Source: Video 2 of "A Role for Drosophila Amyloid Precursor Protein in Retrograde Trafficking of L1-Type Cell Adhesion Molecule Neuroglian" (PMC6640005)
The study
The authors live-image vesicle transport in the axons of the giant fibers, two large neurons (axon diameter 6–8 µm) of the adult fly central nervous system, and test whether changing APPL affects it.

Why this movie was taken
It is the control recording, labelled APPLd/+;Nrg-GFP: flies heterozygous for the APPL null allele, to be compared with null mutants. GFP-tagged Neuroglian (Nrg, an L1-type cell adhesion molecule) is expressed in the giant fibers with R68A06-Gal4; it labels vesicles and also the axonal membrane. Shown in greyscale, single panel, without photobleaching. The nervous system was isolated from young adults (1–5 days old) and the axons imaged by confocal in the cervical connective. The labels put the soma to the left and the synapse to the right. Recorded at one frame per second according to the figure legend; no clock or scale bar is visible in the supplied frames.

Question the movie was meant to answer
How do Nrg-GFP vesicles behave in control giant fiber axons: do they move or stay in place, and in which direction?

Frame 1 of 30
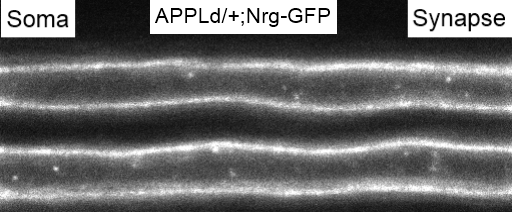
The two giant fibers run side by side through the cervical connective, carrying the escape command from brain to thoracic ganglia, and each depends on a distant soma for most of its membrane proteins. Neuroglian is made in the soma, sorted into vesicles and delivered along the axon. In fly axons generally, microtubules point their plus ends toward the synapse, so kinesins haul cargo outward while dynein returns endosomes and material for degradation toward the soma; cargo may also pause or be tethered.

Here Nrg-GFP reports both ends of that pathway. Its continuous bright lines show protein already resident in each axon's plasma membrane, and the scattered puncta in the axoplasm are vesicle-sized carriers. About a dozen stand out across both axons, some isolated and bright, others faint, clustered or close to the membrane. The haze between them probably combines out-of-focus membrane with carriers too small or dim to resolve.

Both axons look intact, with smooth, unbroken outlines and no swellings packed with vesicles that would suggest a blockage. These flies keep one functional APPL copy, so they set the baseline for the null. A single frame cannot separate outbound, returning and parked vesicles; displacement over the coming seconds must do that.

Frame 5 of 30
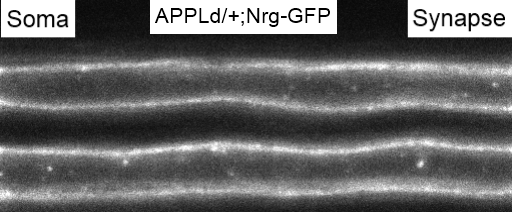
The giant fibers carry Neuroglian in both directions at once, with some carriers held in place. In the upper axon, a bright vesicle near the synaptic end advances synapseward in every frame, covering slightly more than one axon diameter in about 4 s. Taking that diameter as 6–8 µm gives roughly 2 µm/s, consistent with kinesin-driven fast transport along microtubules.

In the lower axon several vesicles move somaward more slowly, at around 0.5 µm/s. One leaves the field at the soma end, another shifts beneath the membrane, and the faint cluster near the synaptic end also travels back. These are probably dynein-driven endosomes, though cargo identity and motors are unlabelled. The cluster ends as one compact, bright body, by coming into focus or by its members converging.

A faint mid-axon punctum in the lower fiber barely moves, suggesting a pause or tether. Membrane contours stay put, so tissue drift cannot explain these opposing movements. The upper axon's membrane-proximal vesicle fades, probably by leaving focus; fusion is not shown.

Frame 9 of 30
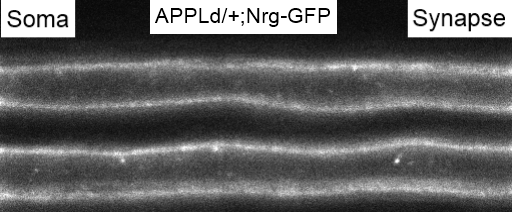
Retrograde traffic dominates this interval. The lower fiber's brightest carrier travels about half an axon diameter toward the soma, roughly 1 µm/s by the same scale, so returning cargo is not always as slow as my earlier 0.5 µm/s. It covers most of that in the first two seconds, then slows, probably because its motors briefly detach or meet an obstacle. As it slows it develops a short tail, perhaps a stretched endosome or an overlapping second carrier. A fainter companion trails it.

The upper fiber also returns Neuroglian: a faint axoplasmic vesicle moves steadily somaward near 1 µm/s, and another punctum appears to travel the same way along the membrane, suggesting transport just beneath it. The outbound carrier is no longer visible, probably having left at the synaptic end.

Near the soma, another lower-fiber vesicle continues back at about 0.5 µm/s while a neighbour under the membrane hardly moves, so fast, slow and paused cargo share one control axon.

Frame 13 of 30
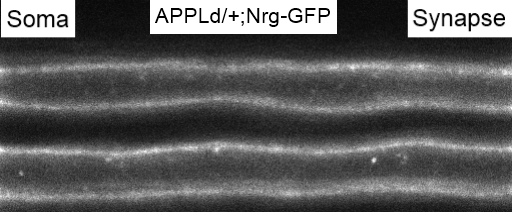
The lower giant fiber keeps returning Neuroglian toward its soma, and the carriers switch pace as they go. Its brightest vesicle moves at roughly 0.6 µm/s for two seconds, then about doubles its speed, so the earlier slowing was temporary. That change probably reflects motor engagement or a cleared obstacle rather than a lasting arrest. Its tail material fades and separates before the acceleration, favouring a second carrier or a detached tubule, though fission cannot be proved. Behind it, a fainter carrier also runs somaward at about 1 µm/s, closing on slower vesicles to form a loose cluster without a blockage.

Nearer the soma, two carriers travel at about 0.6 µm/s, one of which had hardly moved before. A mid-axon punctum at the membrane stays fixed, probably tethered.

The upper fiber shows that direction is not fixed. The vesicle running somaward under its outer membrane slows over three seconds, stops, and in the last second steps back toward the synapse; a fainter neighbour also ends nearer the synapse than it began. In mid-axoplasm a faint punctum probably runs outward at about 1.5 µm/s, crossing a returning one. In these axons outbound Nrg-GFP vesicles are mostly exceedingly faint (PMC5570280), so such glimpses may stand for more traffic.

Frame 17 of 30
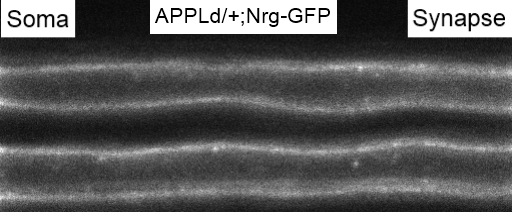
Retrograde delivery continues in the lower fiber, in short runs and pauses, while two upper-fiber vesicles turn around. The lower fiber's brightest carrier barely moves for the first second, then restarts somaward and builds to about 1.2 µm/s over the last two. This repeated stop-and-go fits motors losing and regaining their grip on microtubules better than steady pulling. The carrier also dims while shifting deeper into the axoplasm, probably leaving focus. It pulls ahead of the loose cluster, which fades as it lags, so the gathering was no lasting jam.

Nearer the soma, one vesicle leaves the field at about 0.8 µm/s, while its neighbour creeps back beneath the membrane at about 0.3–0.4 µm/s. The mid-axon membrane punctum stays fixed, ruling out lengthwise tissue drift in this fiber.

In the upper fiber, the vesicle under the outer membrane jumps about 2 µm toward the synapse in one second, stalls for two, then starts somaward again. Its neighbour also drifts outward about 1 µm before turning back. A third vesicle near the inner membrane moves somaward throughout at about 0.6 µm/s, so the axon itself has not slid. Purified vesicles carrying both dynein and kinesin reverse in this way without other regulators (PMC10662051); here a similar contest is likely but unlabelled.

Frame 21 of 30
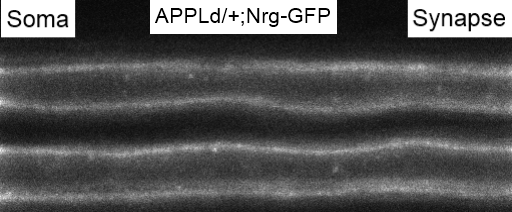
Retrograde traffic now dominates both giant fibers. In the upper axon, a vesicle close to the inner membrane, barely visible at first, sharpens and runs somaward at about 1.3 µm/s, then fades, probably leaving focus. Nearer the synapse another returning carrier comes into view, moves at about 1 µm/s for two seconds, then stops, while its neighbour under the outer membrane slows and dims. Such independent pauses suggest that local motor release or obstacles, rather than a shared loss of energy, set each vesicle's pace.

The lower fiber's bright axoplasmic carrier starts at about 1.5 µm/s, slows over two seconds to about 0.4, then recovers to roughly 1 µm/s. It elongates obliquely on the way, perhaps a tubular endosome under tension, though an overlapping second carrier is possible. The mid-axon membrane punctum stays fixed throughout, strengthening the case for a tether.

New faint puncta in the upper axon toward the soma are too brief to assign direction, so outbound delivery remains unconfirmed here.

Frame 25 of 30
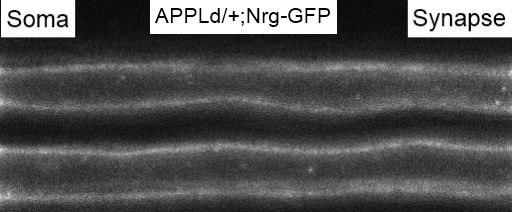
The giant fibers keep returning Neuroglian, and the lower fiber's carrier now settles into a sustained run. Its bright axoplasmic vesicle covers about half an axon diameter toward the soma at a near-even 1 µm/s, without the earlier stalls, probably because enough motors stay engaged to keep it moving. It also becomes more compact, which fits a stretched endosome relaxing, reorientation or separation of an overlapping carrier.

Fresh cargo enters the upper fiber from the synaptic end: one bright vesicle near the inner membrane moves somaward at about 0.8 µm/s, and a second appears close behind it, too late to measure. A fainter carrier farther along also seems to go somaward, while dim puncta toward the soma barely shift.

The lower fiber's membrane punctum dims as the whole recording bleaches, yet it flickers back at the same place, so it is still held there rather than clearly released. Two faint puncta next to the outer membranes edge the other way. One in the upper fiber creeps synapseward at about 0.3 µm/s, where the reversing vesicle was last seen and perhaps the same one; one in the lower fiber may move outward at up to about 1 µm/s. Both are too dim to be certain, but they fit weakly labelled outbound or hesitating carriers.

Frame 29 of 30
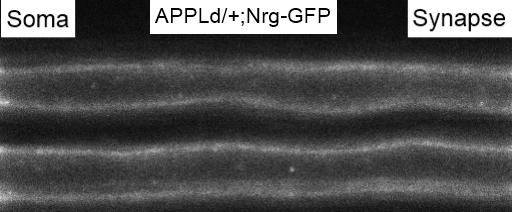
The giant fibers keep sending Neuroglian back toward their somata, with each vesicle still setting its own pace. The lower fiber's bright carrier slows to about 0.6 µm/s for two seconds, then recovers to about 1 µm/s without changing direction. A fainter neighbour ahead of it hardly moves, so one vesicle can stay nearly parked while another travels in the same axoplasm.

In the same fiber, a punctum beside the outer membrane moves the other way. It is diffuse at first, sharpens as it probably enters focus, and advances about 3 µm toward the synapse over the interval, roughly 0.7 µm/s. That is slower than the fast outbound run at the start, so outward movement also has more than one pace.

In the upper fiber, a dim mid-axon vesicle waits about a second, then runs somaward at roughly 1.2–1.5 µm/s, probably as dynein re-engages. Near the synaptic end, the inner-membrane vesicle averages about 0.7 µm/s while two followers gain on it at roughly 1.3–1.5 µm/s. Only one sharp punctum then remains, through overlap or focus loss; fusion is not shown.

Overall, visible cargo is mobile and mostly retrograde, with brief pauses and no lasting jam. Outbound carriers may be undercounted, since resident membrane Neuroglian could hide dim ones.

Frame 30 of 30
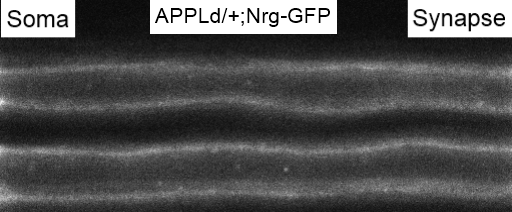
The control giant fibers end the recording with cargo moving both ways, still mostly toward the soma. In this last second, the lower fiber's bright vesicle moves roughly 1 µm somaward and stays compact, matching the pace it had recovered, so its motors probably remain engaged. The fainter vesicle ahead hardly shifts, which again places the difference in each cargo's own motors or attachments rather than in the axon's energy supply.

In the upper fiber, the inner-membrane vesicle near the synaptic end blurs and shifts somaward only slightly, while a dim one near the soma may also edge back. The punctum beside the lower fiber's outer membrane advances another micrometre or so toward the synapse. It continues the course of the previous seconds as a sharp body at the same depth, so one slow outbound carrier is now the best reading. It and the bright vesicle move oppositely in one axon, which excludes a shift of the tissue.

The control baseline is therefore mobile cargo, mostly retrograde among the traceable vesicles, with pauses, occasional reversals and a minority going outward. Whether losing APPL alters this needs the null recording.

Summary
The giant fibers depend on distant somata for Neuroglian, so carriers must travel out and used or surplus protein must come back. Nrg-GFP marks both the protein resident in the axon membrane and the vesicles in the axoplasm. During 0–4 s, one upper-axon vesicle ran toward the synapse at about 2 µm/s while lower-axon vesicles moved somaward. From about 4 s onward, traceable traffic was mostly retrograde in both fibers. The lower fiber's brightest carrier, which emerged from a faint cluster by 4 s, travelled roughly three axon diameters somaward by 29 s. It averaged about 0.8–0.9 µm/s, with slow phases and restarts. An upper-fiber vesicle under the outer membrane ran somaward until about 11 s, turned and moved about 3 µm toward the synapse by 13 s, then turned back. A fainter carrier in the lower fiber moved outward at about 0.7 µm/s in the last seconds. New returning vesicles entered the upper fiber from the synaptic end from about 21 s. One membrane punctum kept its place throughout its visible life, dimming after 20 s. Loose groups dispersed, and no swelling or jam formed. Kinesin and dynein probably drive the two directions, but neither was labelled. Speeds assume a 6–8 µm axon diameter.

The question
Most traceable Nrg-GFP vesicles in these control axons move, predominantly toward the soma; a minority go outward, reverse, pause or stay fixed. The lower fiber's bright carrier lies progressively nearer the soma in frames 9, 17, 25 and 30, while the axon outlines hold position. Frames 1–5 show a fast outbound run, frames 9–17 a vesicle that reverses, and frames 28–30 a slow outbound one. The true balance of directions is only partly answered, because few vesicles can be followed, some leave focus, and the recording bleaches by about a third. Earlier work in these axons saw only 31% of Nrg-GFP vesicles going outward, against 52% with an mCherry tag, and found most outbound GFP vesicles exceedingly faint (PMC5570280). The retrograde excess here is therefore partly one of visibility. The companion null recording shows many bright puncta holding position, unlike this one, but one recording of each cannot establish what losing APPL does.

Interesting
First, the clearest outbound vesicle moved about twice as fast as most returning ones, without a stop. That matches earlier measurements: outbound Nrg vesicles mostly at 1.6–2 µm/s and steady, returning ones either bright, slow and variable or faster and even (PMC5570280). The lower fiber's bright carrier has the changeable pace of the slow class but a higher average, so it does not fit neatly. Confidence is moderate for the match and low for cargo identity; Rab5 or Rab7 markers, with a bleached stretch to count arrivals from each side, would test it.

Second, the bright carrier slowed and restarted without clearly reversing, while an upper-fiber vesicle did reverse as a nearby one kept going somaward. This suggests control by each vesicle's own motors or local obstacles rather than tissue movement. Confidence is high for the pace changes, fairly high for the reversal and low for the cause; faster imaging with labelled microtubules and partial dynein reduction could separate these.

Third, the punctum at the lower fiber's membrane held its place for at least 25 s, only weakly detectable afterwards. It could be a docked carrier, an endocytic site or a Neuroglian cluster. Confidence is fairly high that it was held, low about identity; clathrin, exocyst or ankyrin co-labelling, plus a pH-sensitive Neuroglian tag, could distinguish these.

